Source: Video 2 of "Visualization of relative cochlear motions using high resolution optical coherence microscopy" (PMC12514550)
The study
The authors use Doppler optical coherence microscopy to image the apical turn of excised, otherwise intact gerbil cochleae and measure nanometre-scale axial motion at each pixel while a piezo-driven probe vibrates the stapes.

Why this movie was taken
It re-expresses the measured motion in a moving frame of reference. Motion along the reticular lamina is subtracted along lines parallel to the outer hair cell axis, so the reticular lamina is stationary by construction. Stimulus: 275 Hz sine, about 87 dB SPL equivalent, at the 275 Hz place. This is a computed animation, not real-time video: a cross-sectional image is warped by the measured axial displacements, magnified 150 times and slowed. Grey level is backscattered light (log scale in the paper's still image); no stain. Single panel, unlabelled. The paper identifies basilar membrane, tunnel of Corti, inner pillar cell, outer hair cells, tectorial membrane, inner sulcus and Reissner's membrane in this cross-section. Pixel spacing is 2 × 2 µm in the companion absolute-motion animation; no scale bar or clock.

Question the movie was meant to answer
How do the structures of the cochlear partition move relative to the reticular lamina during sound-like stimulation?

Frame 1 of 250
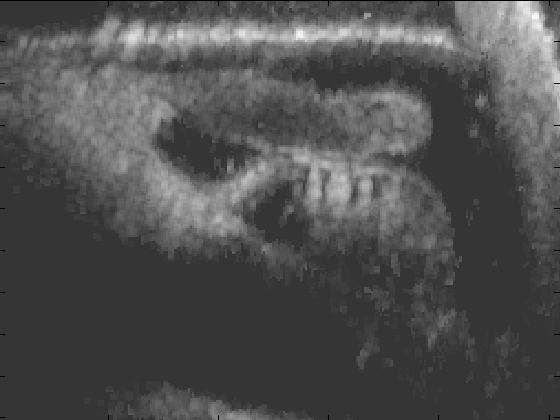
The organ of Corti turns sound-driven vibration into shear at the hair bundles, and this cross-section holds the parts that do it. Three columns of strong backscatter are the outer hair cell rows, hanging from the reticular lamina, the stiff plate formed by hair cell and supporting cell apices. The inner pillar cell slants as a strut beside the fluid-filled tunnel of Corti, with the faint basilar membrane beneath. The tectorial membrane, a collagen-rich gel, arches from the limbus over the inner sulcus and ends in a thick, rounded outer margin above the hair cells. Reissner's membrane roofs the endolymph above.

In other work, fluid pressure moves the basilar membrane, the partition pivots, and the tectorial membrane and reticular lamina slide past each other, deflecting stereocilia and gating their transduction channels. Motion between the two plates therefore matters more than their shared motion, so the authors hold the reticular lamina still. Excision removes most of the endocochlear potential's drive, so the response is probably largely passive.

The partition's anatomy looks preserved: the tunnel is open, the hair cell columns upright, and the tectorial membrane lies close over them, with a narrow gap under its outer edge. One frame samples one phase, so it cannot yet show relative motion.

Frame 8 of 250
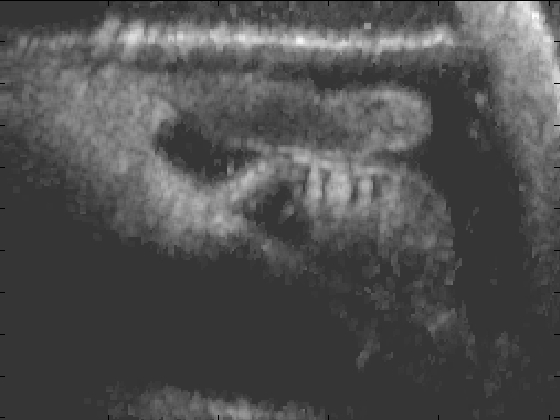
The outer margin of the tectorial membrane separates slightly from the reticular lamina in this part of the cycle, by roughly 15–20 nm, while Reissner's membrane moves about 65 nm towards the organ of Corti. The margin's lift widens the narrow endolymph gap beneath it a little. The gel over the pillar heads hardly shifts, but the gel over the inner sulcus descends by about as much as the margin lifts. The tectorial membrane therefore seems to rock or flex about the pillar-head region rather than rise as a rigid plate. Such rocking would probably move endolymph in and out of the gap, but hair-bundle deflection is not resolved here.

Reissner's membrane goes from slightly bowed to sagging, narrowing the endolymph above the tectorial membrane. In the companion absolute-motion animation the lamina is also falling here, so Reissner's membrane falls further in the same direction, and the margin lifts only because it descends behind the lamina.

The hair cell columns and inner pillar cell barely deform, but the floor of the tunnel of Corti approaches the lamina by about 20 nm. The floor lies near the spiral lamina and falls less than the lamina above it, so the tunnel narrows.

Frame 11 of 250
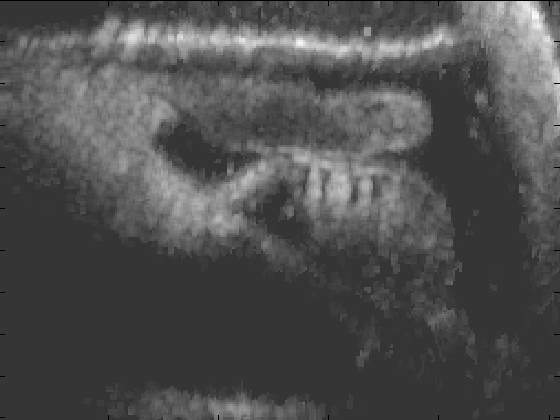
Reissner's membrane continues towards the organ of Corti but more slowly, while the outer tectorial margin holds its lift relative to the reticular lamina. The sag deepens mainly over the outer margin of the tectorial membrane, further thinning the endolymph between them, and stays small near the limbus, where Reissner's membrane is anchored.

The gap beneath the margin does not clearly change and the margin's upper surface has begun to sink back, so its lift has probably passed its peak before Reissner's membrane reaches its own. The two would then be out of phase rather than simply opposed. The gel over the inner sulcus keeps descending, by another 20 nm or so.

The companion absolute-motion animation shows the lamina still falling here, so Reissner's membrane descends further than a descending lamina. The hair cell columns keep their length, but the floor of the tunnel of Corti comes about 15 nm closer to the lamina, so the tunnel continues to narrow.

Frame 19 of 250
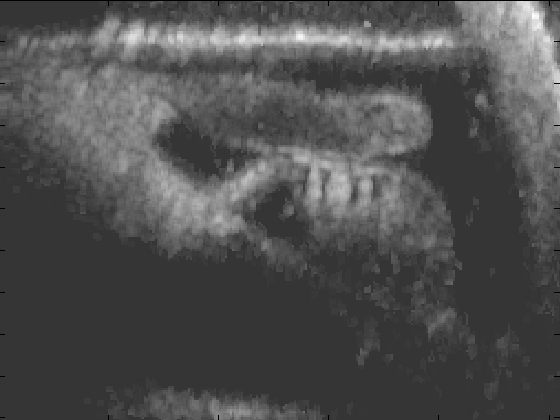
Reissner's membrane has reversed and now moves away from the organ of Corti, as expected of a sinusoidally driven partition entering the other half of its swing. Its sag bottoms out soon after the previous frame, then flattens faster and faster until the membrane is nearly straight, reopening the endolymph above the tectorial membrane. That slow turn and quick recovery fit harmonic motion. In the companion absolute-motion animation the reticular lamina turns at about the same time and rises, so Reissner's membrane is rising further than the lamina.

The outer tectorial margin settles towards the lamina by roughly 15–25 nm, narrowing the gap beneath it, which would probably push endolymph back out. The margin still descends a little after the lamina has turned, so it trails the lamina rather than moving on its own course, perhaps through viscous or elastic coupling.

The tunnel of Corti opens as its floor recedes about 13 nm from the lamina. The inner sulcus also opens, but because its tectorial roof lifts away; its floor stays still. The outer hair cell columns show no clear length change.

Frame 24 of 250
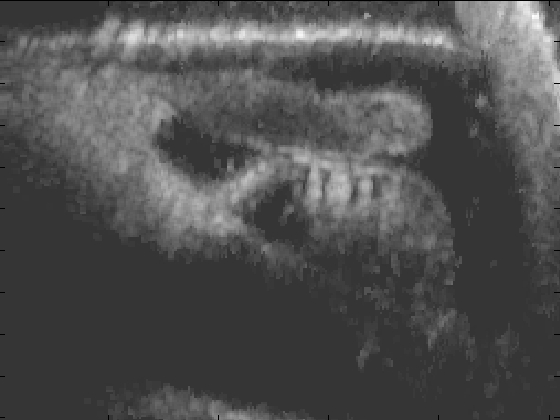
Reissner's membrane passes through its straight position and begins to bow away from the organ of Corti, so the earlier sag has inverted. It moves most over the outer tectorial margin and little near the limbus, as expected of a compliant sheet held at its edges, and the endolymph beneath it deepens. Its rise slows towards the end, so its outward turning point is near.

The tissue far below the partition tilts, its outer part shifting away from the lamina. This tissue does not move in the companion absolute-motion animation, so the shift is the subtracted motion of the lamina: the outer lamina is rising, and Reissner's membrane is rising further.

The floor of the tunnel of Corti recedes about 25 nm further from the lamina, the largest change within the organ here, because the lamina rises while the floor, near the spiral lamina, moves less. The hair cell columns keep their length. The tectorial margin shows no further settling; its edge ends slightly higher, so the gap beneath it is essentially steady.

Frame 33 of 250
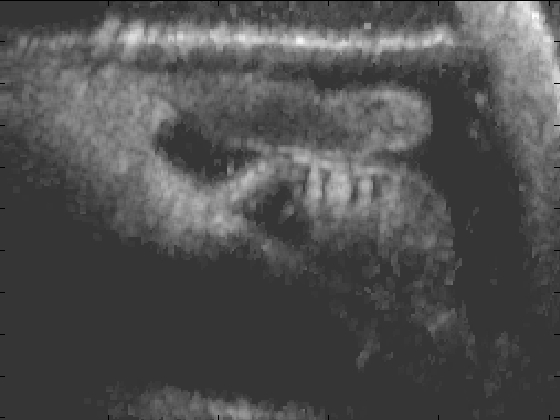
The partition has entered the return half of its cycle: Reissner's membrane swings from its outward bow through straight to a shallow sag, thinning the endolymph over the tectorial membrane. It turns slowly, then speeds up through the straight position. The section is now practically identical to frame 8, so the animation replays one fitted cycle of 25 frames, and its repeats cannot test the response again.

The outer tectorial margin lifts by roughly 15–20 nm as Reissner's membrane descends, reopening the wedge-shaped gap above the reticular lamina, with endolymph probably drawn back under the margin. The gel over the inner sulcus sinks meanwhile.

Reissner's outer attachment, the lateral wall and the tissue far below all shift the opposite way to mid-membrane. The wall and far tissue do not move in the companion absolute-motion animation, so they show that the outer lamina is falling. Reissner's membrane falls further, and the tectorial margin descends slightly behind the lamina beneath it.

The tunnel floor approaches the lamina by about 20 nm, while the outer hair cell columns show no clear length change.

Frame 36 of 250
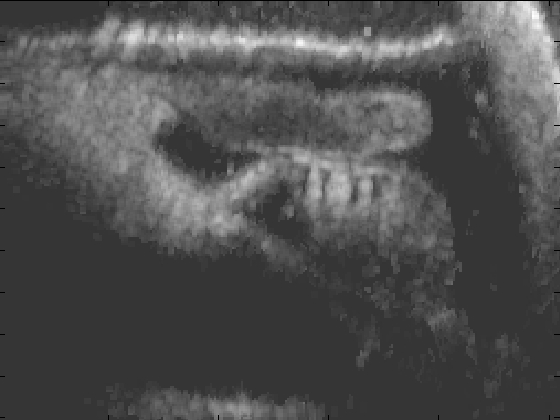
Reissner's membrane continues towards the organ of Corti, deepening its sag and thinning the endolymph over the outer half of the tectorial membrane. The sag grows away from the attachments and stays small near the limbus, as expected of a compliant sheet anchored at its edges and loaded by fluid. Its descent is slowing, so it is probably nearing its turning point.

The partition below deforms by comparable amounts in this interval. The floor of the tunnel of Corti comes about 15 nm closer to the reticular lamina, and the tectorial roof of the inner sulcus sinks by about 20 nm. The tectorial margin keeps its lift and the gap beneath it does not widen further, while its upper surface starts to sink, so the margin peaks earlier than Reissner's membrane.

The lateral wall near Reissner's attachment shifts strongly the opposite way to the sag. That wall is still in the companion absolute-motion animation, so the shift means that the outer lamina is still falling. The hair cell columns show no clear change in length.

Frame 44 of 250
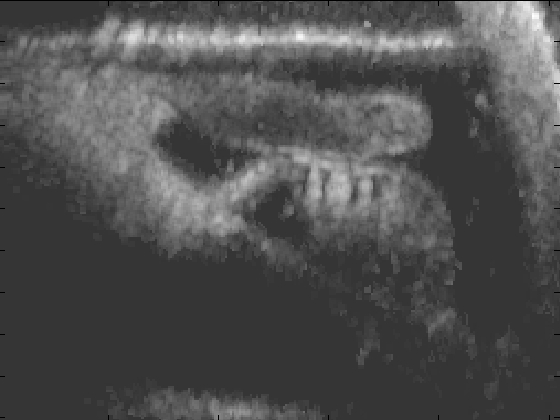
Reissner's membrane reverses and moves away from the organ of Corti, flattening its sag until it is almost straight and reopening the endolymph above the tectorial membrane. It lingers near its lowest point before speeding up, covering about 50 nm relative to the lamina. This is the same fitted recovery as between frames 11 and 19, so it is not a second observation.

The membrane's outer attachment moves the opposite way, towards the level of the lamina, and the far tissue tilts slightly away from it. With the far tissue stationary in the companion absolute-motion animation, this means that the outer lamina is rising, with Reissner's membrane rising further.

The tectorial margin settles by roughly 15–25 nm and narrows the gap beneath it, since it turns slightly later than the lamina; any outflow of endolymph from there remains a guess. The tunnel of Corti opens a little as its floor recedes from the lamina, and the inner sulcus opens as the tectorial membrane above it lifts. The outer hair cell columns keep their length within what can be resolved.

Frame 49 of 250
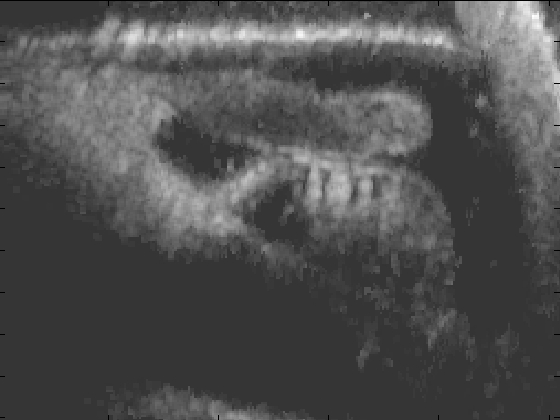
Reissner's membrane swings through its straight position and bows away from the organ of Corti, most strongly over the outer half of the tectorial membrane, deepening the endolymph between them. The partition returns to the shape it had at frame 24 because the same fitted cycle is replayed.

The lateral wall and the outer end of the far tissue shift the opposite way, away from Reissner's mid-span. These tissues are stationary in the companion absolute-motion animation, so the outer reticular lamina is still rising, with Reissner's membrane rising further, probably because its thin sheet follows endolymph displacement that the stiffer organ below restricts.

The tectorial margin has finished settling and its edge rises slightly, so the narrow gap beneath it hardly changes. The floor of the tunnel of Corti recedes about 25 nm from the lamina, opening the tunnel, and a small reflector inside it stretches obliquely. Motion therefore varies across this fluid space, though the warping may exaggerate the reflector's shape. The outer hair cell columns show no resolvable length change.

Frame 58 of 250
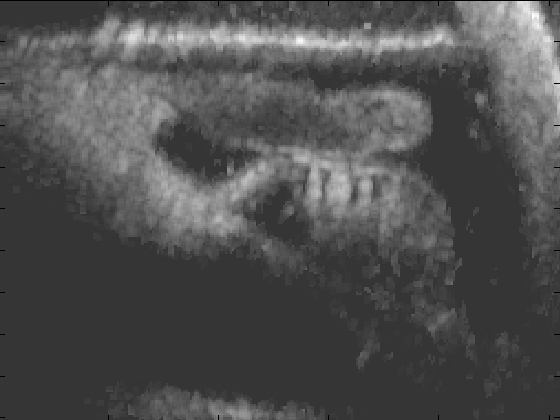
The partition enters another return half-cycle, and parts of it again move in opposite directions relative to the reticular lamina. Reissner's membrane lingers in its outward bow, then swings through straight into a shallow sag over the outer tectorial membrane. The shape is the same as 25 and 50 frames earlier because one fitted cycle is replayed.

The outer tectorial margin lifts slightly and widens the wedge beneath it, the gel over the pillar heads stays close to the lamina, and the gel over the inner sulcus descends, so the membrane rocks. Antiphase motion of the inner and outer hair cell regions has been proposed to drive fluid past inner hair cell bundles, but sound-driven imaging at 150–500 Hz found the tectorial membrane phase-locked to the stereocilia of both cell types (PMC8110531). Neither flow nor bundles are resolved here.

Reissner's outer attachment and the outer far tissue shift opposite to mid-membrane, as expected if the outer lamina is falling, which the companion absolute-motion animation shows. The tunnel floor approaches the lamina by about 20 nm, the inner sulcus narrows from its tectorial roof while its floor stays still, and the hair cell columns show no resolvable length change.

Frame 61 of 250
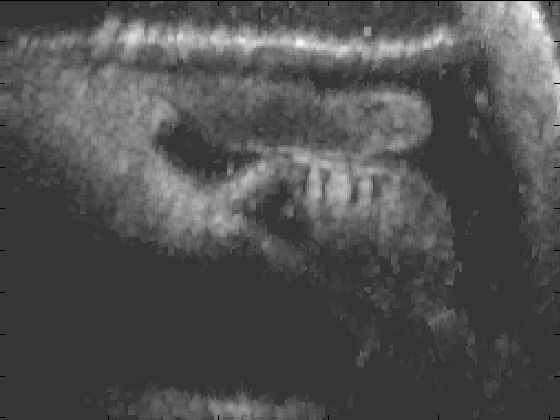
Reissner's membrane is braking towards the turning point on its organ-of-Corti side. Most of its added sag appears in the first part of the interval, then the descent slows, as expected of sinusoidal motion near peak displacement. The endolymph over the outer tectorial membrane thins again, while the limbal end, held by its attachment, moves much less.

A small reflector just above the membrane, in scala vestibuli, descends by a similar amount. This fits Reissner's membrane moving with the adjacent fluid, though a single weak speck is limited evidence.

The tectorial margin keeps its lift without clearly widening the gap below, so its main excursion came earlier in this half-cycle. The floor of the tunnel of Corti comes about 15 nm closer to the reticular lamina, and the reflector inside the tunnel becomes more compact, reversing the stretching noted at frame 49. The two changes together suggest that the tunnel space is being shortened along the hair cell axis. The tectorial membrane also sinks further over the inner sulcus, whereas the hair cell columns show no resolvable length change.

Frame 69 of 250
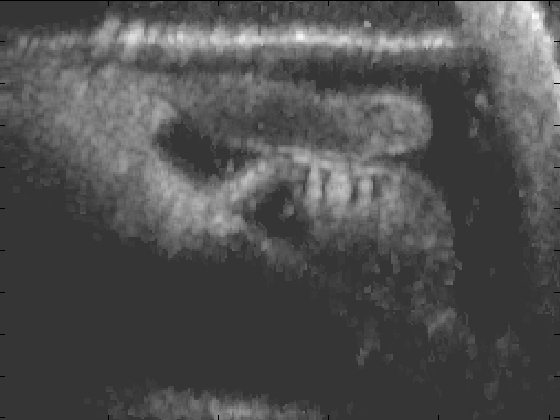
Reissner's membrane passes its turning point and swings away from the organ of Corti, reopening the endolymph above the tectorial membrane. It sags slightly deeper at first, then flattens with increasing speed until almost straight. The small reflector in scala vestibuli reverses with it, fitting motion shared with the adjacent fluid.

The membrane's outer attachment and lateral wall shift the opposite way, towards the level of the lamina. The wall is stationary in the companion absolute-motion animation, so the outer lamina is rising towards scala vestibuli and Reissner's membrane is rising further.

The floor of the tunnel of Corti recedes about 13 nm from the lamina. It rises less than the lamina, probably because it lies near the stiff spiral lamina, so the tunnel opens once per cycle. The inner sulcus opens too, but from above, as the tectorial membrane lifts off a floor that stays still. The outer tectorial margin meanwhile settles by roughly 15–25 nm, turning slightly later than the lamina, and the hair cell columns show no resolvable length change.

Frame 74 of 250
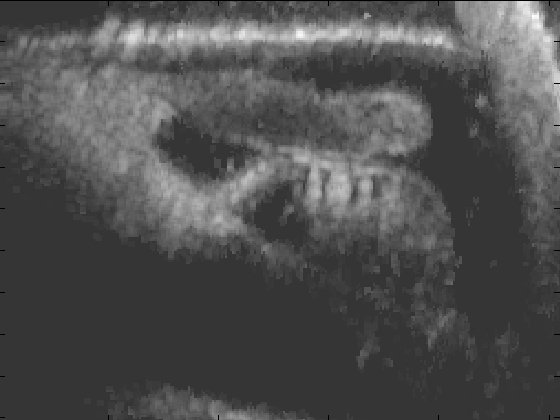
Reissner's membrane crosses its straight position and bows away from the organ of Corti, rising fastest at the start of the interval and slowing as it nears its outward turning point. Endolymph deepens over the outer tectorial membrane, and the reflector in scala vestibuli keeps pace, again fitting motion shared with the adjacent fluid.

The lateral wall shifts the other way, and the far tissue tilts, with its outer part moving away from the lamina and its inner part nearly steady. The far tissue is fixed in the companion absolute-motion animation, so its tilt mirrors the subtracted motion. There the lamina's excursion roughly doubles from the pillar heads, near 80 nm, to its outer side, near 160 nm, so the partition pivots near the spiral lamina. Excised gerbil tissue driven by fluid pressure also rotated about its bony edge (PMC11102476).

The floor of the tunnel of Corti recedes about 25 nm from the lamina as the reflector inside it stretches obliquely, so there is a motion gradient there, though warping may exaggerate it. The subtectorial gap and hair cell columns show no resolvable change.

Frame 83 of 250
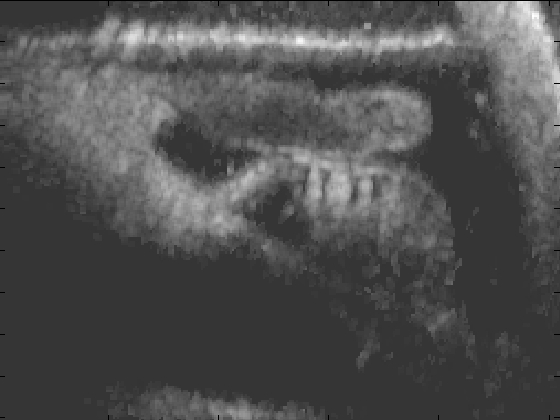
The outer tectorial margin again separates from the reticular lamina as Reissner's membrane swings towards the organ of Corti, the fourth repeat of this pairing. Reissner's membrane lingers in its outward bow, then passes quickly through straight into a shallow sag, with the scala vestibuli reflector descending alongside it. The wedge under the tectorial margin opens during this descent, while the gel near the pillar heads stays put. The gel therefore seems to flex or pivot in step with the drive, probably drawing endolymph beneath its margin.

This is only motion along the hair cell axis. The sliding shear thought to deflect the bundles runs across that axis, so a small gap change need not mean little bundle stimulation.

The outer hair cell columns again show no resolvable length change. If pixels are 2 µm here too, 150-fold magnification makes one pixel about 13 nm of real motion, so smaller strains could be missed; constant length is an upper limit, not proof of rigidity.

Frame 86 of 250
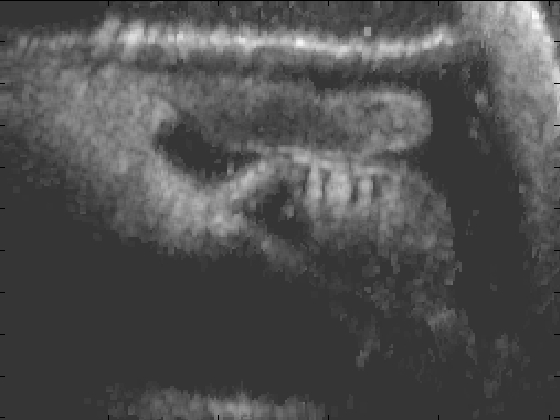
Reissner's membrane slows towards its turning point near the organ of Corti. Its sag over the outer tectorial membrane deepens mostly at the start of the interval, and the scala vestibuli reflector slows beside it, again fitting shared motion with the adjacent fluid. As 25 frames span one 275 Hz cycle, these three frames represent about 0.4 ms of real vibration.

The tectorial margin stays lifted without opening the wedge beneath it further, and its upper surface is already sinking back. Its lift peaks roughly a fifth of a cycle before Reissner's membrane reaches its deepest sag, so the two motions are staggered rather than opposed. In the companion absolute-motion animation the margin swings about as far as the outer lamina but slightly later. That small lag is enough to produce the separation, and probably reflects the gel's inertia or viscous and elastic coupling.

The floor of the tunnel of Corti comes about 15 nm closer to the lamina and the reflector inside becomes more compact. The outer hair cell columns keep their length within resolution, so this low-frequency, probably passive response shows larger relative motion at Reissner's membrane than within the organ.

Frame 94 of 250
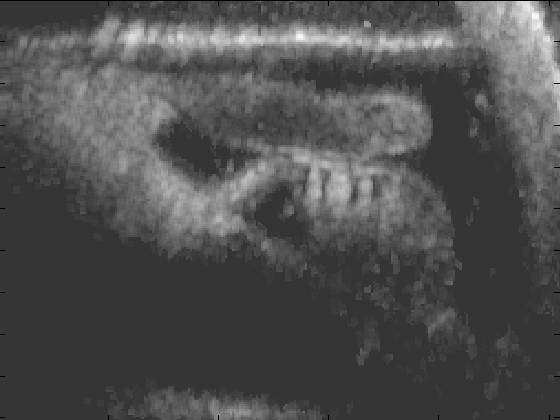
Reissner's membrane turns around near the organ of Corti and springs back to almost straight. It sags slightly deeper at first, then flattens increasingly fast, and the scala vestibuli reflector rises with it. Its outer attachment shifts the opposite way, as expected if the outer lamina is rising, which the companion absolute-motion animation shows.

Endolymph is practically incompressible, so the space reopening over the outer tectorial membrane must be filled from elsewhere, probably by flow along the cochlea or from other parts of this section. The flow itself is not visible.

The tunnel of Corti opens slightly as its floor recedes from the lamina. In other work, outer hair cell motility was suggested to cause oscillating flow along the tunnel (discussed in PMC11737868); the small cyclic opening here could do something similar, probably passively. The inner sulcus opens because the tectorial membrane above it lifts, its floor staying still. The outer tectorial margin settles by roughly 15–25 nm, narrowing its gap while the sulcus widens, so endolymph could shift between these spaces, and the hair cell columns keep their length within resolution.

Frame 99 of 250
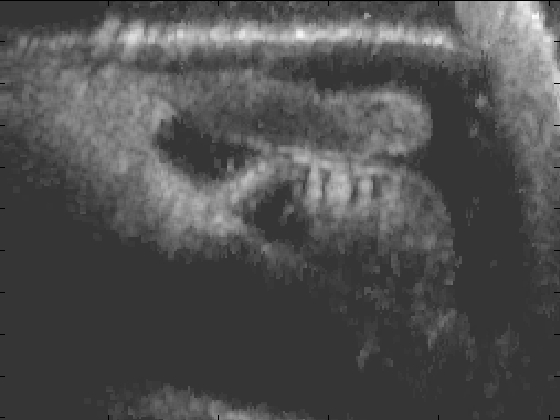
Reissner's membrane swings through straight into an outward bow, deepening the endolymph over the outer tectorial membrane. It rises fastest at first and slows as it nears its outward extreme, and the scala vestibuli reflector rises with it. Its outer end bends the opposite way with the lateral wall, and the far tissue tilts away on its outer side. The wall and far tissue are stationary in the companion absolute-motion animation, so the outer reticular lamina is still rising, and mid-membrane is rising further.

Within the organ of Corti, the main change is in the tunnel, whose floor recedes about 25 nm from the lamina while the reflector inside stretches obliquely. This is consistent with a gradient in axial motion, although warping could exaggerate the reflector's shape. The subtectorial gap and outer hair cell columns show no resolvable change.

The shape is practically identical to frames 24, 49 and 74, because the animation replays one fitted amplitude and phase per location. The recurrences show the model's periodicity, not the tissue's cycle-to-cycle steadiness.

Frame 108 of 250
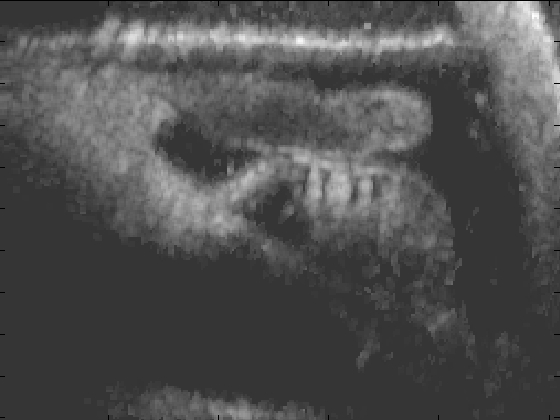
The outer tectorial margin separates slightly from the reticular lamina while Reissner's membrane swings from its outward bow, through straight, into a shallow sag over it. Reissner's membrane lingers at first and does most of its travel late, and the scala vestibuli reflector descends with it. This is the descent already seen ending at frame 83, so it illustrates the fitted motion rather than adding a new test of it.

If the spacing is 2 µm, mid-membrane travels roughly 55–70 nm relative to the lamina, while the tectorial margin lifts only about 15–20 nm. The gel therefore largely follows the lamina, probably because its limbal attachment, close coupling to the hair cell surface and viscous fluid in the narrow gap resist separation, whereas Reissner's membrane yields to endolymph. The margin trails the falling lamina slightly, and that opens the wedge beneath it. Over the inner sulcus the gel instead descends about 25 nm towards the floor.

The outer attachment rises oppositely because the outer lamina is falling, as the companion absolute-motion animation shows. The tunnel floor approaches the lamina by about 20 nm, and the outer hair cell columns show no resolvable length change.

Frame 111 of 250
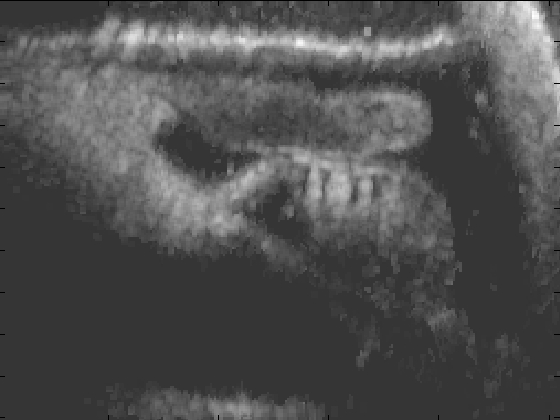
Reissner's membrane nears its turning point on the organ of Corti side, and its descent slows as expected of sinusoidal motion. The sag over the outer tectorial membrane deepens mostly at the start of the interval. The scala vestibuli reflector drops and slows with it, while the limbal end barely moves. This is the phase already seen at frame 86, so it adds no independent support.

The endolymph over the tectorial margin thins, yet the margin keeps its lift and the wedge beneath it does not clearly widen. Fluid leaving that upper space is therefore not visibly squeezing the outer gel onto the hair cells. The gel over the inner sulcus does sink further, by about 20 nm, so fluid there must be displaced, perhaps along the cochlea, though neither flow nor pressure is measured here.

The floor of the tunnel of Corti comes about 15 nm closer to the reticular lamina and the tunnel reflector becomes slightly more compact, but the outer hair cell columns show no resolvable length change.

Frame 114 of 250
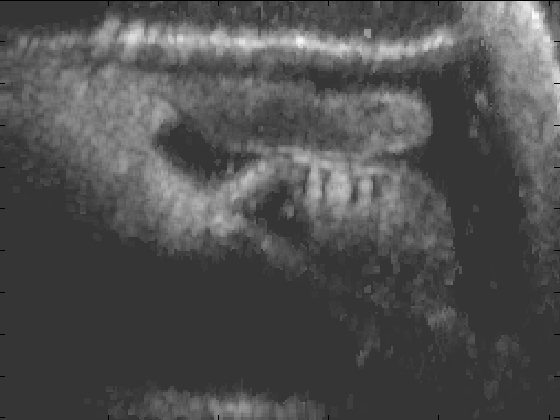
Reissner's membrane is at or very near its turning point on the organ of Corti side, where sinusoidal velocity falls to zero. Its sag over the outer tectorial membrane deepens by 15 nm at most, and the scala vestibuli reflector descends by a similarly small amount. This is close to the membrane's peak displacement, about 110 nm from its outward extreme. The sag is deepest over the outer tectorial membrane and tapers towards the limbus, a profile that combines the membrane's own bending with the lamina motion subtracted from it.

The tectorial margin is no longer rising and begins to sink slightly, while the tunnel of Corti stays near its narrowest and the outer hair cell columns show no resolvable change.

In other work, outer hair cell bundles, attached to the tectorial membrane, follow displacement, whereas inner hair cell bundles were inferred to follow velocity through fluid drag. Imaging in apical guinea pig cochlea challenges this, finding both bundle types embedded in the tectorial membrane (PMC8110531). Which view holds decides whether a pause like this separates the two cell types; the sliding shear that matters most to them is not measured here.

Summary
The cochlear partition turns fluid-borne vibration into relative motion between its layers. Here the reticular lamina is held still by subtraction, so only that relative motion remains. One cycle takes 25 frames (3.6 ms of real vibration). Starting from its outward extreme (frame 1), Reissner's membrane sags over the outer tectorial membrane, turns near frames 13–14, crosses straight near frame 19 and bows outward again by frames 24–26. The outer tectorial margin lifts during the descent, peaks roughly a fifth of a cycle before the deepest sag, and settles as Reissner's membrane recovers. The gel over the pillar heads hardly shifts, while the gel over the inner sulcus sinks and lifts with Reissner's membrane. The tunnel of Corti narrows during the sag and reopens during recovery. Outer hair cell columns show no resolvable length change. All 250 frames replay this one fitted cycle, so repeats are not independent evidence.

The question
The movie answers this largely. Relative to the lamina, Reissner's membrane moves most, about 110 nm between its outward extreme (frame 1) and sag (frames 13–14) if spacing is 2 µm. The roof of the inner sulcus moves about 50 nm, the tunnel floor about 40 nm and the outer tectorial margin about 25–30 nm (compare frames 8 and 19). The inner sulcus floor, inner pillar cell and hair cells stay within about 13 nm of rest. The movie does not show sliding shear or bundle deflection, and smaller strains could be missed.

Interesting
1. Reissner's membrane moves further than the lamina, in the same direction. The companion absolute-motion animation confirms this: the bony wall and far tissue are still, the lamina swings roughly 90–160 nm from inner to outer side, and Reissner's membrane about 190 nm. It may follow endolymph displacement. Confidence is high for this section; repeat ears would show whether it is general.

2. The tectorial margin swings about as far as the outer lamina but slightly later, and that lag produces the lift. With the sinking gel over the inner sulcus, this suggests rocking that could move fluid beneath the membrane. Confidence is moderate to low: the shifts are near resolution, and subtracting lamina motion beyond the hair cells could distort them. Two-angle imaging and tracer particles would help; tectorial collagen mutants would test stiffness.

3. The tunnel floor moves less than the lamina above it, so the tunnel opens cyclically, and a reflector inside it stretches obliquely (frames 49, 74, 99). This could pump fluid passively. Confidence is moderate for the opening and low for the reflector's shape, because warping could exaggerate it. Comparing sections and stimulus levels, and blocking outer hair cell motility with salicylate, would separate passive from active strain.

